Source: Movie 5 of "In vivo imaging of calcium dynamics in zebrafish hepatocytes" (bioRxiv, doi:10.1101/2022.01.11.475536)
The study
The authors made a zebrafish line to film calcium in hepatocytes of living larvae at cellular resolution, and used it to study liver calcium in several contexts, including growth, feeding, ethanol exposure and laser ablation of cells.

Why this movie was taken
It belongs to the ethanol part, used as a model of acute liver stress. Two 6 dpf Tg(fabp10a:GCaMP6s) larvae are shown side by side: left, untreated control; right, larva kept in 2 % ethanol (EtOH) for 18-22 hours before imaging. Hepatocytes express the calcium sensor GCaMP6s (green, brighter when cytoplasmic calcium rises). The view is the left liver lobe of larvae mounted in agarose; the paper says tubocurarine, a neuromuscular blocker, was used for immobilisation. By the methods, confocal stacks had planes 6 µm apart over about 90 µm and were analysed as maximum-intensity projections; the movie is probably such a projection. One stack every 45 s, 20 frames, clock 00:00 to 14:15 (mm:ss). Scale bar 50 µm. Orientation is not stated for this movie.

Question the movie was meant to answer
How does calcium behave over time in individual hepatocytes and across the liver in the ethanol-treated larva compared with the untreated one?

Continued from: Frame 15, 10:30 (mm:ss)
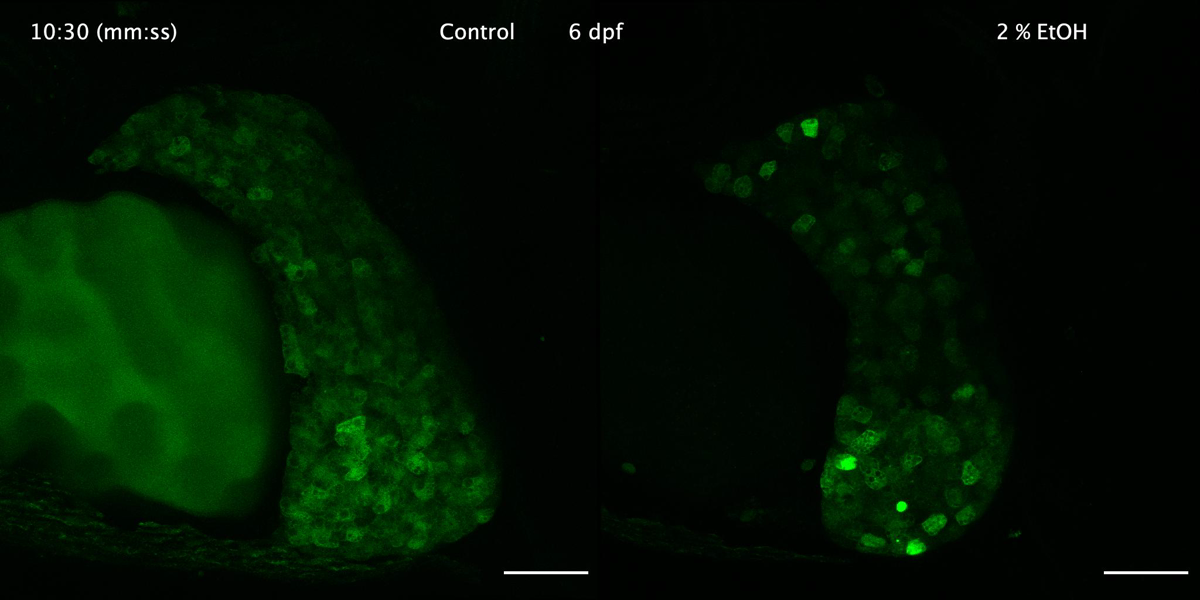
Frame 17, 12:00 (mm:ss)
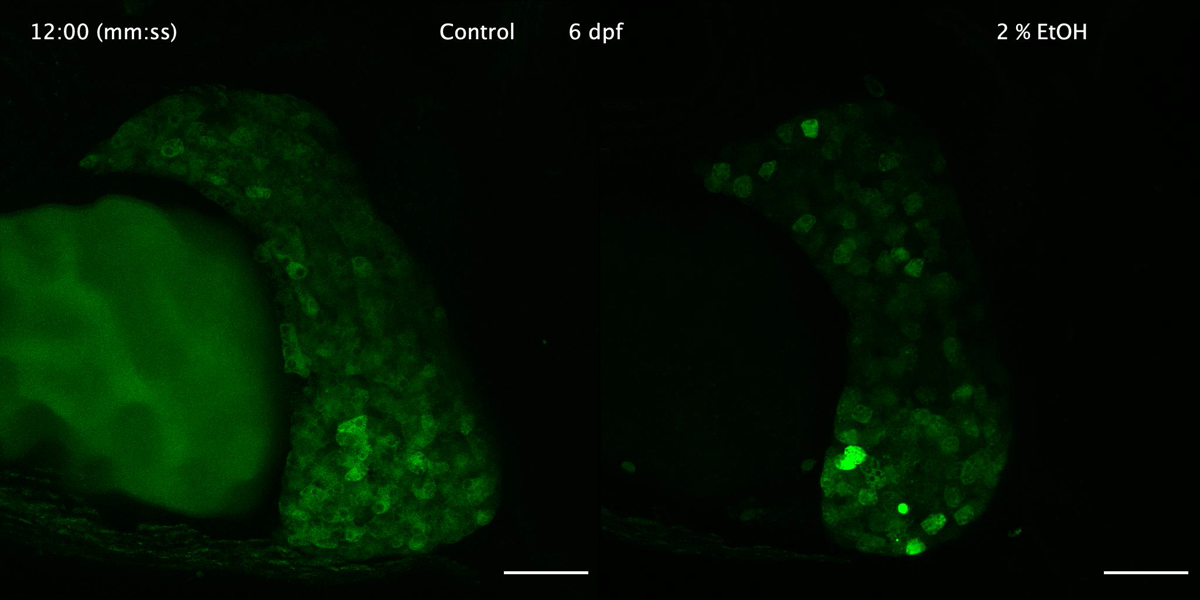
Calcium elevation now involves two touching hepatocytes at the lower inner edge of the ethanol-treated lobe. The cell that peaked at 10:30 stays near the display maximum, while its neighbour brightens moderately by 11:15 and becomes intense by 12:00, with small dark vacuoles in its cytoplasm. This order is the best evidence so far for cell-to-cell recruitment, perhaps by calcium or IP3 through gap junctions, or by ATP from a stressed cell; both routes are proposed for hepatocytes (PMC6180170). Spread over tens of seconds to one neighbour is not a lobe-wide wave, however, and shared local stress could also explain it.

Other cells nearby respond unevenly. One about 25 µm away, not touching the pair, switches on from background by 12:00, and one just above the pair rises slightly, whereas the honeycomb-like cell loses about half its signal by 11:15 and the rest by 12:00. An adjoining cell with large vacuoles does not change. An outer-edge hepatocyte clears over 90 s, the upper-tip cell begins to dim, and another near the mid-lobe inner edge brightens by 11:15, then partly falls. The compact lower-margin cell and the round body remain bright.

The control hepatocyte that lit at 10:30 is dark again by 11:15, a brief transient; the others stay nearly steady even as gut motion shifts the tissue.

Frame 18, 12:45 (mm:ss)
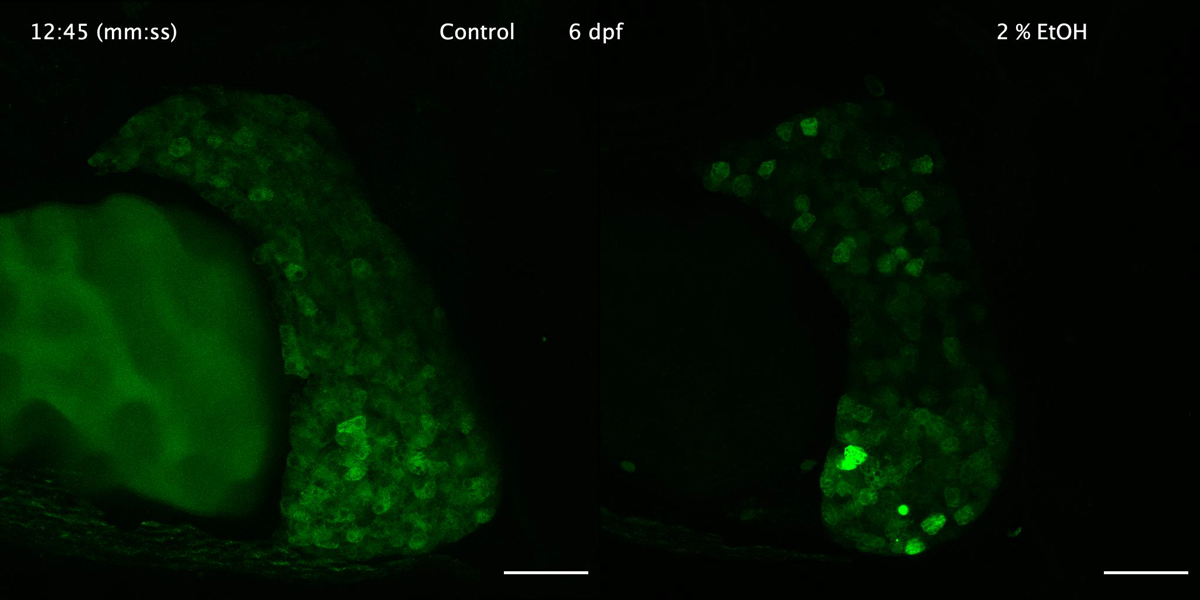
Hepatocytes in the ethanol-treated liver keep firing singly, and activity shifts back toward the upper lobe. A cell at the upper outer edge goes from dim to bright within 45 s, and one beside the upper-tip cell brightens modestly. In the mid-lobe, a hepatocyte brightens next to one that was already active, so local recruitment is possible, but the outer-edge cell has no bright neighbour touching it and probably fired on its own. Lower down, the hepatocyte that lit at 09:45 beside the lower-margin cell brightens again, showing a fluctuating rather than a fixed elevation. A lower outer-edge cell clears over the same interval.

The touching pair on the lower inner edge stays near the display maximum, so the second cell's elevation now lasts at least 45 s. The two nearby cells that rose by 12:00 stay moderately raised, but no further ring of responders forms, which argues against strong spread by ATP or gap junctions. Continued release or calcium entry, or pumps slowed by stress, could hold the pair high.

Control hepatocytes stay nearly steady. The largest change on that side is the gut contents refolding, which reflects motility rather than liver calcium.

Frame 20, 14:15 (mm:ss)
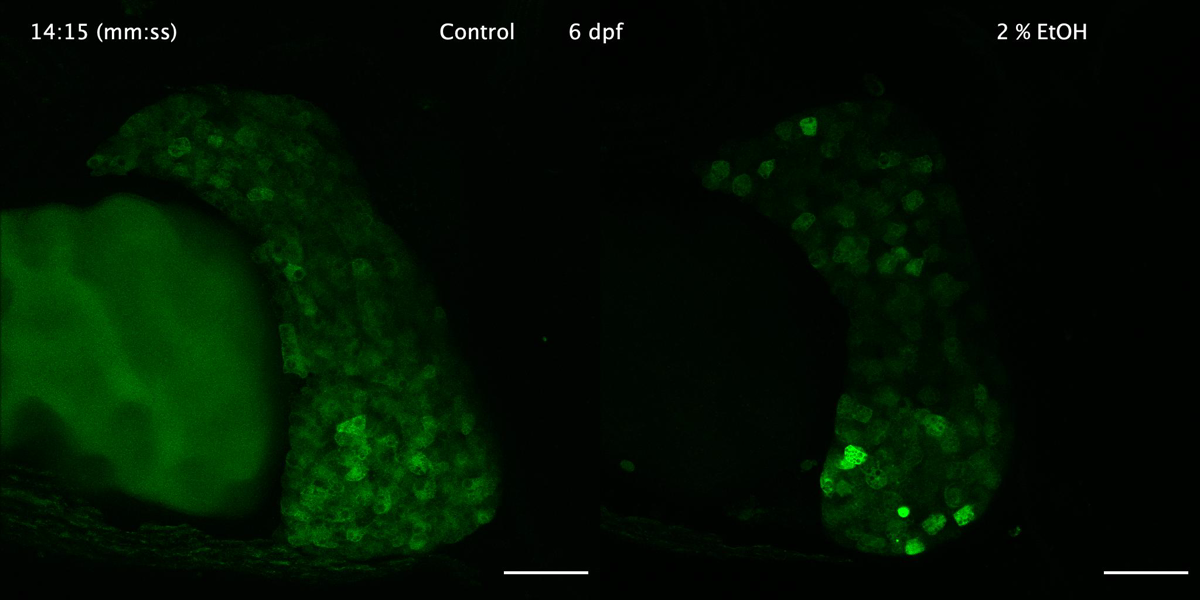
Hepatocytes in the ethanol-treated liver are still cycling independently as the movie ends. The lower outer-edge cell brightens strongly between 13:30 and 14:15 while the bright cell beside it dims partly. This is the cell that was high from 05:15 to 07:30 and rebounded weakly at 09:00, so its stores had refilled enough to fire again. A vacuolated hepatocyte also brightens in the outer half of the lower lobe. The upper outer-edge cell that lit at 12:45 has dipped only slightly, so its rise already lasts at least 90 s.

The touching pair on the lower inner edge remains bright, both members now somewhat lower, without recruiting a ring of neighbours; the nearby cell that lit at 12:00 has mostly cleared. The lower-margin cell, bright since 00:00, and the round body also persist, so brief transients coexist with a few prolonged, possibly injured states.

Most control hepatocytes stay steady, though the upper-lobe cell that rose near 04:30 probably brightens weakly again. The comparison supports more frequent, stronger and largely unsynchronised calcium rises with ethanol, but only one larva per condition is shown. The treated larva also lacks glowing gut contents, so a difference in gut filling or nutrition could contribute.

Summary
Hepatocytes normally keep cytoplasmic calcium low, raise it by store release and calcium entry, and restore it with pumps. GCaMP6s shows the calcium changes, not their trigger. In the control, most cells held a modest, steady signal. One rounded cell, very bright at 00:00, faded smoothly into its surroundings by about 09:00, through calcium clearance or loss of sensor; a cell touching it dimmed by 02:15. An upper-lobe cell rose briefly at 04:30-05:15 and a cell facing the gut at 10:30.

In the ethanol-treated liver, scattered hepatocytes switched on and off throughout. Many rose within one 45 s interval and cleared over one or two, including a vacuole-filled cell lit at 03:00-03:45 and dim by 05:15. Several fired again after minutes, such as one near the upper tip (00:00, 03:00-05:15, 08:15 on) and one at the lower outer edge (05:15-07:30, 14:15). Others stayed high: one lower-margin cell from 00:00 to the end, whose neighbour flared at 04:30 and cleared over about five minutes, and one on the lower inner edge from 10:30, joined by a touching neighbour by 12:00. A small, round, intensely bright body persisted, shifting a few micrometres against the tissue; it is possibly a dying cell. Ethanol stress probably disturbs calcium handling unevenly, but no lobe-wide wave was seen.

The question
The movie answers it partly. By one criterion applied to both livers, the ethanol-treated one shows roughly ten times as many calcium rises, stronger and mostly unsynchronised, plus a few prolonged elevations. The untreated hepatocytes are mostly quiet, though not silent; an untreated 6 dpf larva in the paper's Movie 3 is similarly quiet. The changing set of bright cells at 00:00, 03:45, 07:30, 10:30 and 14:15 shows this well. One larva per condition cannot establish that ethanol is the cause. Stacks 45 s apart could miss brief spikes or fast fronts, but lobe-wide synchronous rises are obvious at the same sampling in an untreated 5 dpf larva (Movie 2), so their absence here is meaningful. A projection can make cells at different depths look adjacent.

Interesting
First, hepatocytes with many sensor-free vacuoles still raise and clear calcium (03:00-05:15; 06:45-07:30), and some do so repeatedly. Similar holes are common in control hepatocytes, so they need not reflect ethanol. If they are lipid, fat loading spares calcium clearance; if some are nuclei or other vacuoles, it says less. A lipid dye with nuclear and membrane markers, imaged together with calcium, would test this.

Second, on the lower inner edge one cell peaked at 10:30 together with a honeycomb-like neighbour, a touching cell followed by 12:00, and a cell about 25 µm away lit at 12:00, without wider spread. This could be selective local recruitment or shared local stress. Confidence is low from one cluster. Faster imaging with gap-junction or purinergic blockers would help, and a death marker would show whether prolonged elevation precedes injury.

Third, quiet hepatocytes look dimmer in the treated liver, by about a third or more, and its gut lacks glowing contents. Lower resting calcium, weaker reporter expression, imaging depth or nutrition could each contribute. In the paper's Movie 4 it is the starved larva whose gut glows and the fed one whose gut is dark, so a dark gut does not imply reduced feeding. A calcium-insensitive reference reporter and feeding-matched larvae would separate these.

